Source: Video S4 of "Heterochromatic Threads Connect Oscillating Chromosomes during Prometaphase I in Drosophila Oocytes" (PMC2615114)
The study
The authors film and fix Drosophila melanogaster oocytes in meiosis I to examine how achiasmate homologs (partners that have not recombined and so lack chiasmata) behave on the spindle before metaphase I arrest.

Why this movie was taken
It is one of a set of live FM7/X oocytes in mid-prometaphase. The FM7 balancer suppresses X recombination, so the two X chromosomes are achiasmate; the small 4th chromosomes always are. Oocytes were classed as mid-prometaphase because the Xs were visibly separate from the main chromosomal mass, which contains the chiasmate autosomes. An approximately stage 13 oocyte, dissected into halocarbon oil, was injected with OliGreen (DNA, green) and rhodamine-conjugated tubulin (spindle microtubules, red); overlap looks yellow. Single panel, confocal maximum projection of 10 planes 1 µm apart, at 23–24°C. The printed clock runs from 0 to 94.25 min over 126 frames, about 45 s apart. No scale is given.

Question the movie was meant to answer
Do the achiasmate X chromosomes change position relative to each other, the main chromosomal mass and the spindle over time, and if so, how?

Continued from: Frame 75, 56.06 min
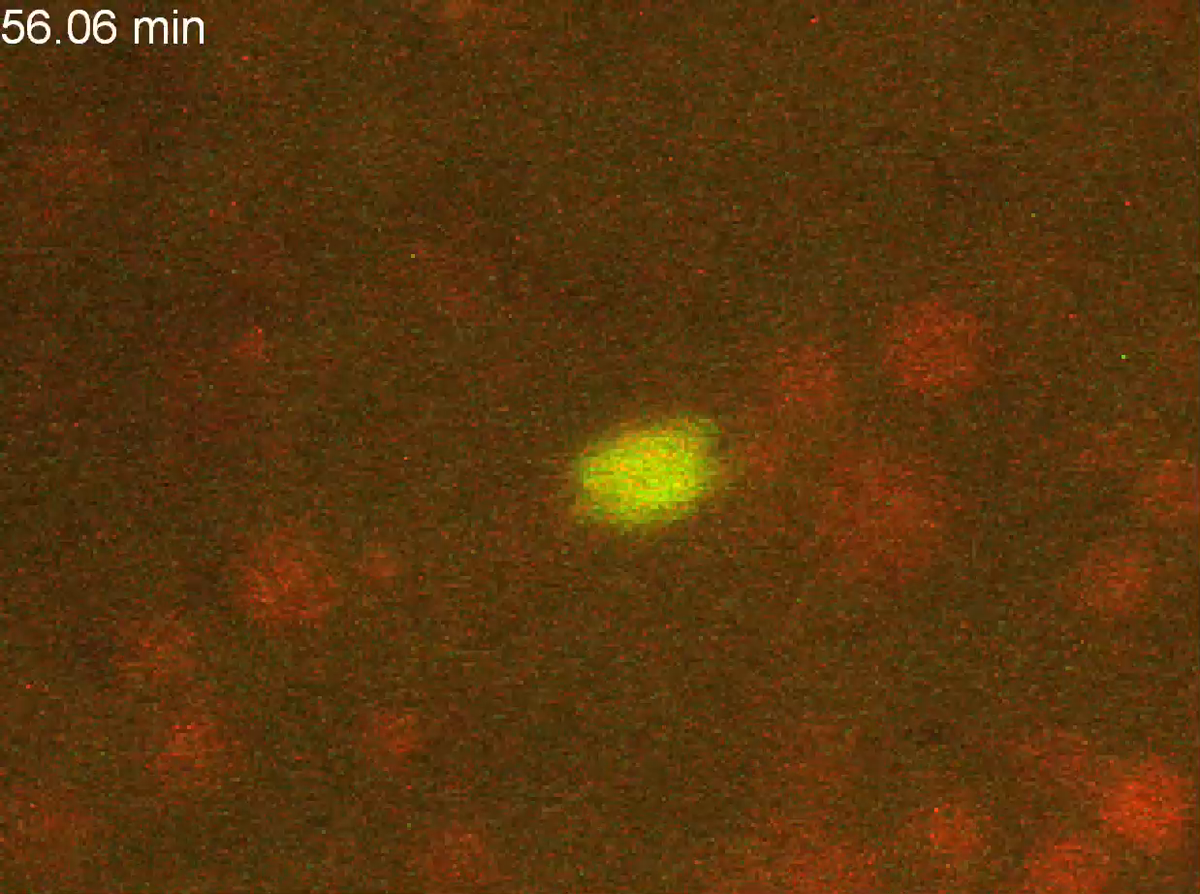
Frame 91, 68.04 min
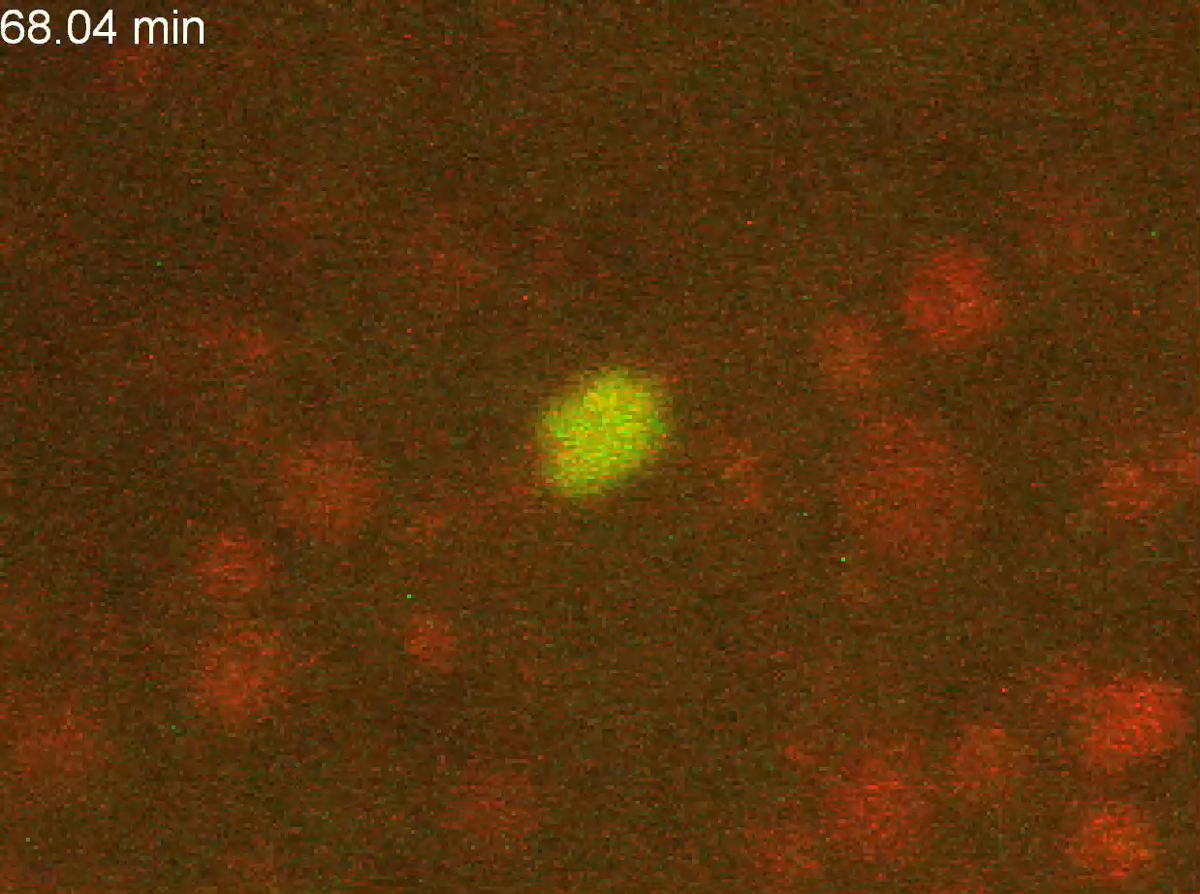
The achiasmate Xs have stayed gathered with the autosomes for about 13 minutes since the last small X-side taper, so congression is better supported. OliGreen shows one body with no separate X or 4th on either side. Its balance has changed, however: the excess of DNA on the former X side faded and was gone by about 60 min, and by 66–67 min a small blunt tip stood out at the opposite end. An arm, a 4th or an X drawn toward the other pole could make it, as could the mass rolling in depth. It does not show whether the X partners face opposite poles.

The chromosomes keep moving. They drifted briefly one way until about 60 min, then jumped back by about 40% of their length by 62 min, while nearby tubulin-rich patches stayed nearly in place. From 62 to 68 min the oval's long axis turned by roughly 20°, partly because the tip appeared at one end. The patches moved mostly in one shared direction and did not turn with it, so simple cytoplasmic flow does not account for the turn. The spindle probably pivoted, although rolling in depth could look similar.

From 62 min a faint tubulin trail reaches from the end opposite the former X side, perhaps part of a spindle half. No pole is resolved.

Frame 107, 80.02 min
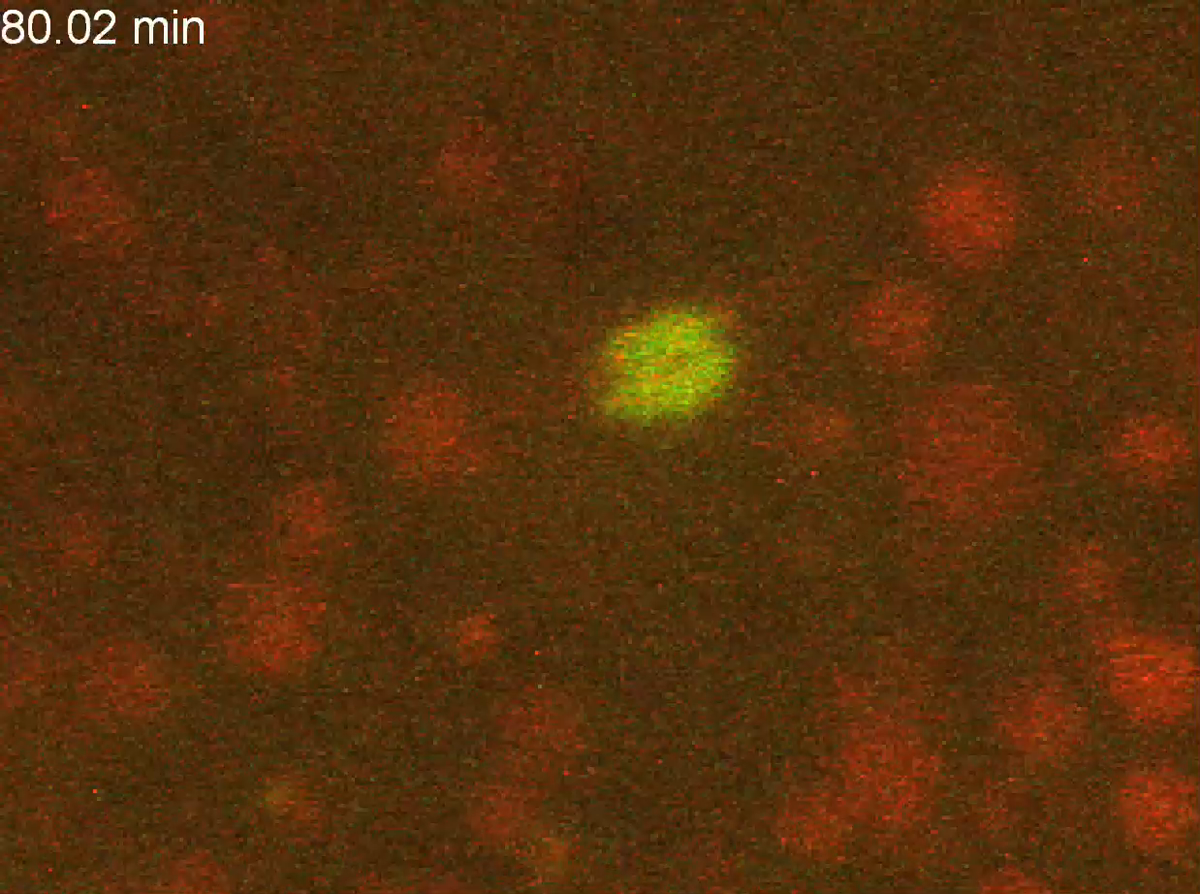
The achiasmate chromosomes stay with the main mass, now about 25 minutes after the last clear X-side taper, but the mass is not static. From about 70 min OliGreen shows it longer, with the small tapered tip at the end opposite the former X side, where the tubulin trail was seen. The mass is now lopsided toward that end, the reverse of the first half of the movie. The tip is sharp near 72 and again near 78 min, blunter in between, and blunter by 80 min. An X arm, a 4th or an autosome arm may be pulled briefly poleward and then drawn back, though a tilt in depth could look similar. An X that has changed sides is possible, but no separate DNA body emerges and OliGreen cannot name the tip, so bi-orientation remains untested.

The mass also jumped by about half its length between 72 and 74 min, much farther than nearby tubulin-rich patches, then slipped back slightly and partly returned. Over the whole interval, however, its displacement lies between those of the patches on either side. Slow cytoplasmic flow therefore probably carries the spindle, with faster spindle movements on top. Only faint tubulin borders the ends of the mass, and no pole is resolved.

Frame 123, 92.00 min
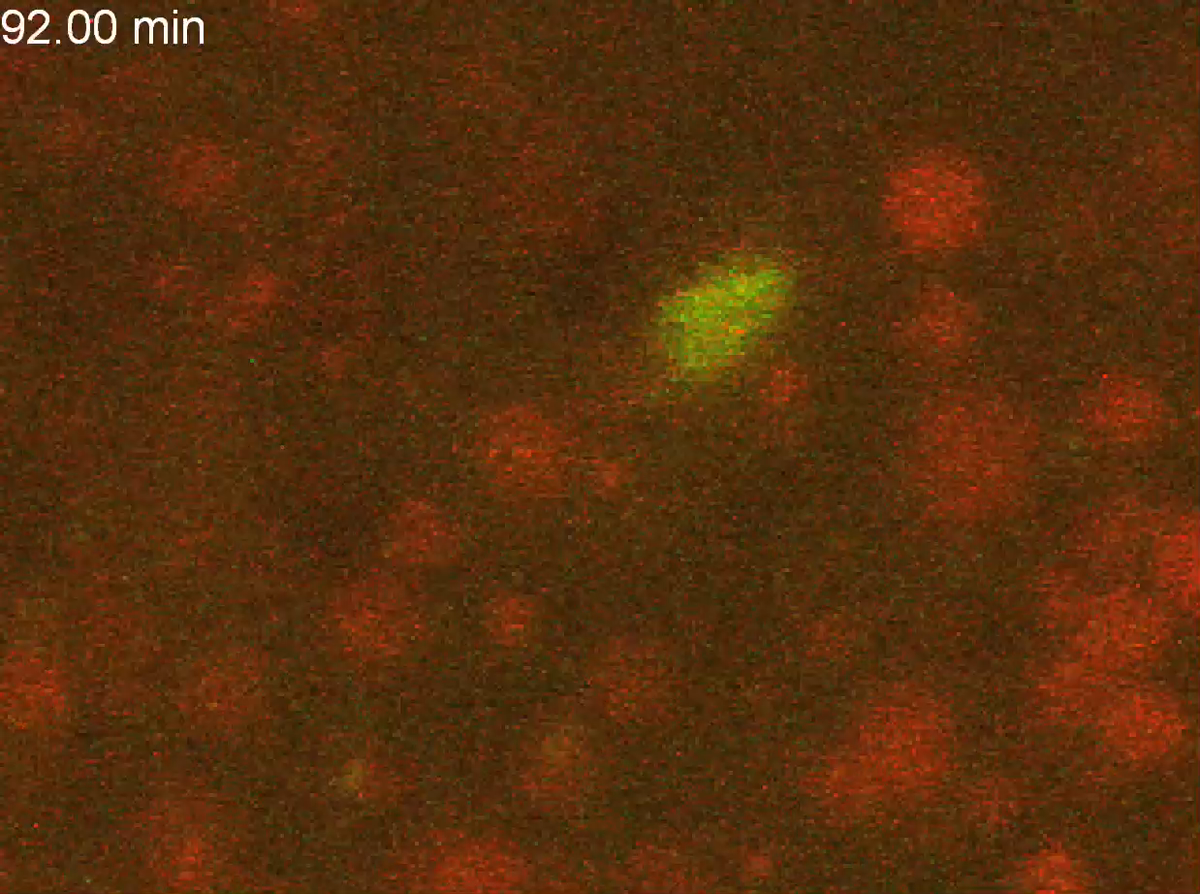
The achiasmate chromosomes still show no lasting separation from the autosomes, but the gathered chromosomes keep changing shape. OliGreen shows the pointed end opposite the former X side re-forming by 83 min, staying pointed to 86 min, blunting near 87 min, then tapering again as the mass becomes longer and narrower from 88 min. A small corner also stands out briefly on the former X side near 84.5 min, the first there since about 55 min. At about 91 min a faint DNA speck lies just beyond the pointed end, and by 92 min only a haze extends from it. An arm or a 4th chromosome may be repeatedly pulled poleward and drawn back, though a tilt in depth could also produce the taper. Bi-orientation of the Xs remains untested.

The mass shifted one way, slipped back by 86 min, then advanced by roughly half its length by 92 min. Tubulin-rich patches on opposite sides moved at different speeds and partly toward each other, so uneven cytoplasmic flow probably carries the spindle. The mass's final advance outpaced nearby patches, however, suggesting additional spindle movement. No pole is resolved.

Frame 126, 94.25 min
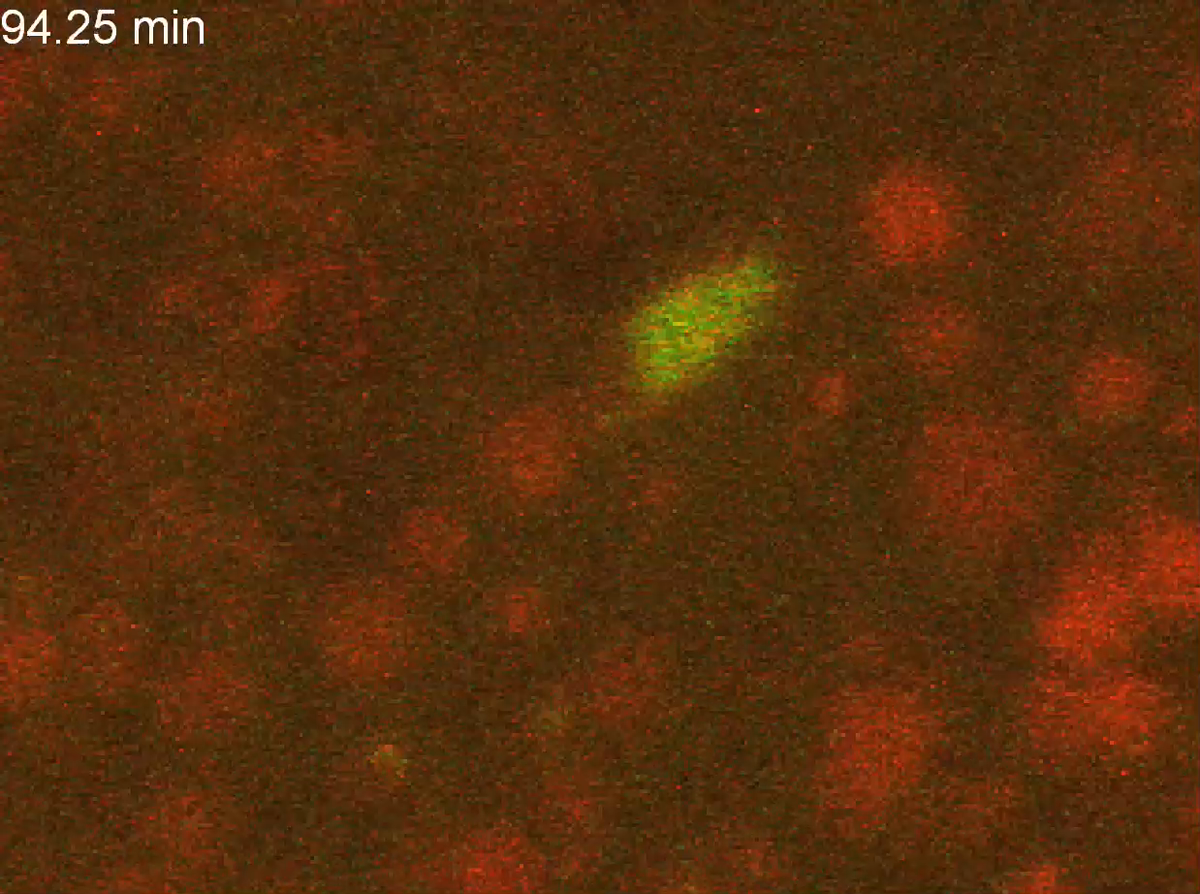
The achiasmate chromosomes end the movie still gathered with the autosomes, with no separate X on either side. The mass has become longer and slimmer, and it now narrows most at the former X side, while a thin, weak trail leaves the other end. A faint DNA spot sits in that trail, close to where a speck showed at about 91 min, and faint tubulin runs along it. This could be spindle microtubules with a 4th chromosome or arm on them, but the spot comes and goes between frames and lies beside a tubulin-rich patch. Stretch along the spindle would fit this shape, as would a tilt in depth.

The mass slipped back slightly by about 93 min and then nearly stopped, while a small patch beside it moved the opposite way, so local flow is uneven.

Overall, the Xs moved from outside the mass to join it, with excursions on the way. A single mass is what other work finds at metaphase I arrest, after achiasmate chromosomes have been out on the spindle in mid-prometaphase (PMC4321026). Neither arrest nor X bi-orientation is shown here.

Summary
A Drosophila oocyte builds its meiosis I spindle around chromatin, without centrosomes. Chiasmata hold recombined autosomes together in one mass, whereas the X and FM7 must be placed by motors, including Nod, and probably by heterochromatic pairing and threads, as known from other work (PMC4207608). At 0 min, OliGreen showed two bodies, most likely the Xs, outside the mass and toward the same side of an elongated, weakly labelled spindle. They came together within 45 seconds, rocked, reached farthest out at about 4.5 min and docked against the autosomes by about 7.5 min, parting slightly again at 12 min. A putative 4th chromosome on the opposite side also approached and was lost from steady view. The docked X lobe lengthened and shortened until about 38 min and shrank to a faint tip by 44 min, which returned only briefly, at about 49 and 55 min. From about 66 min a small tip instead came and went at the opposite end. The mass jumped repeatedly along the spindle axis and ended longer and slimmer. In other work all chromosomes form one mass at metaphase I arrest (PMC4321026), so this fits congression, but arrest was not shown. Tubulin was too faint to resolve poles.

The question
Partly. The achiasmate Xs do change position. They moved relative to each other (0 to 3 min), then outward a little and in to the autosomal mass (3 to 7.5 min), parted briefly (12 min), and made small excursions while docked (20 to 38 min) before their projection shrank (38 to 44 min) and came and went until about 55 min. The frames at 0, 18.72, 44.09 and 68.04 min show this sequence. The net movement is inward, with smaller reversals on the way. Both partners stayed on one side for as long as they could be seen. Later the mass became lopsided toward the other side, which would fit a chromosome reaching that half, but OliGreen cannot name the tip. In another FM7/X oocyte of the study, Xs on opposite sides show as lobes flanking the mass along a clear spindle; no such arrangement appears here, so neither switching of sides nor bi-orientation is shown. Movement relative to the spindle is poorly answered, because no poles were resolved and tilt in depth can mimic short excursions.

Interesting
1. The putative Xs met before joining the autosomes, so partner association may precede congression. Confidence is moderate: two bodies came together, but their identity and contact in depth are unproven. X-specific live labels and three-dimensional tracking in many oocytes, with and without Nod, would test this.

2. The whole chromosome mass turned and jumped, by up to about half its length within about two minutes, while nearby tubulin-rich patches moved far less, so the spindle may be actively moved as well as carried by flow. Confidence is high for the displacement and low for the cause. Tracking labelled poles with cytoplasmic tracers, then perturbing actin or microtubule motors, would separate these.

3. The DNA that protruded on the X side until about 55 min gave way, from about 66 min, to a tip at the opposite end that repeatedly tapered and blunted. Arms, a 4th chromosome or an X may be pulled toward the other pole. Confidence is moderate for the change of side and low for its cause, because rolling in depth looks similar. Labelled X and 4th centromeres, imaged in three dimensions with a stronger tubulin reporter, would show whether partners come to lie on opposite sides.

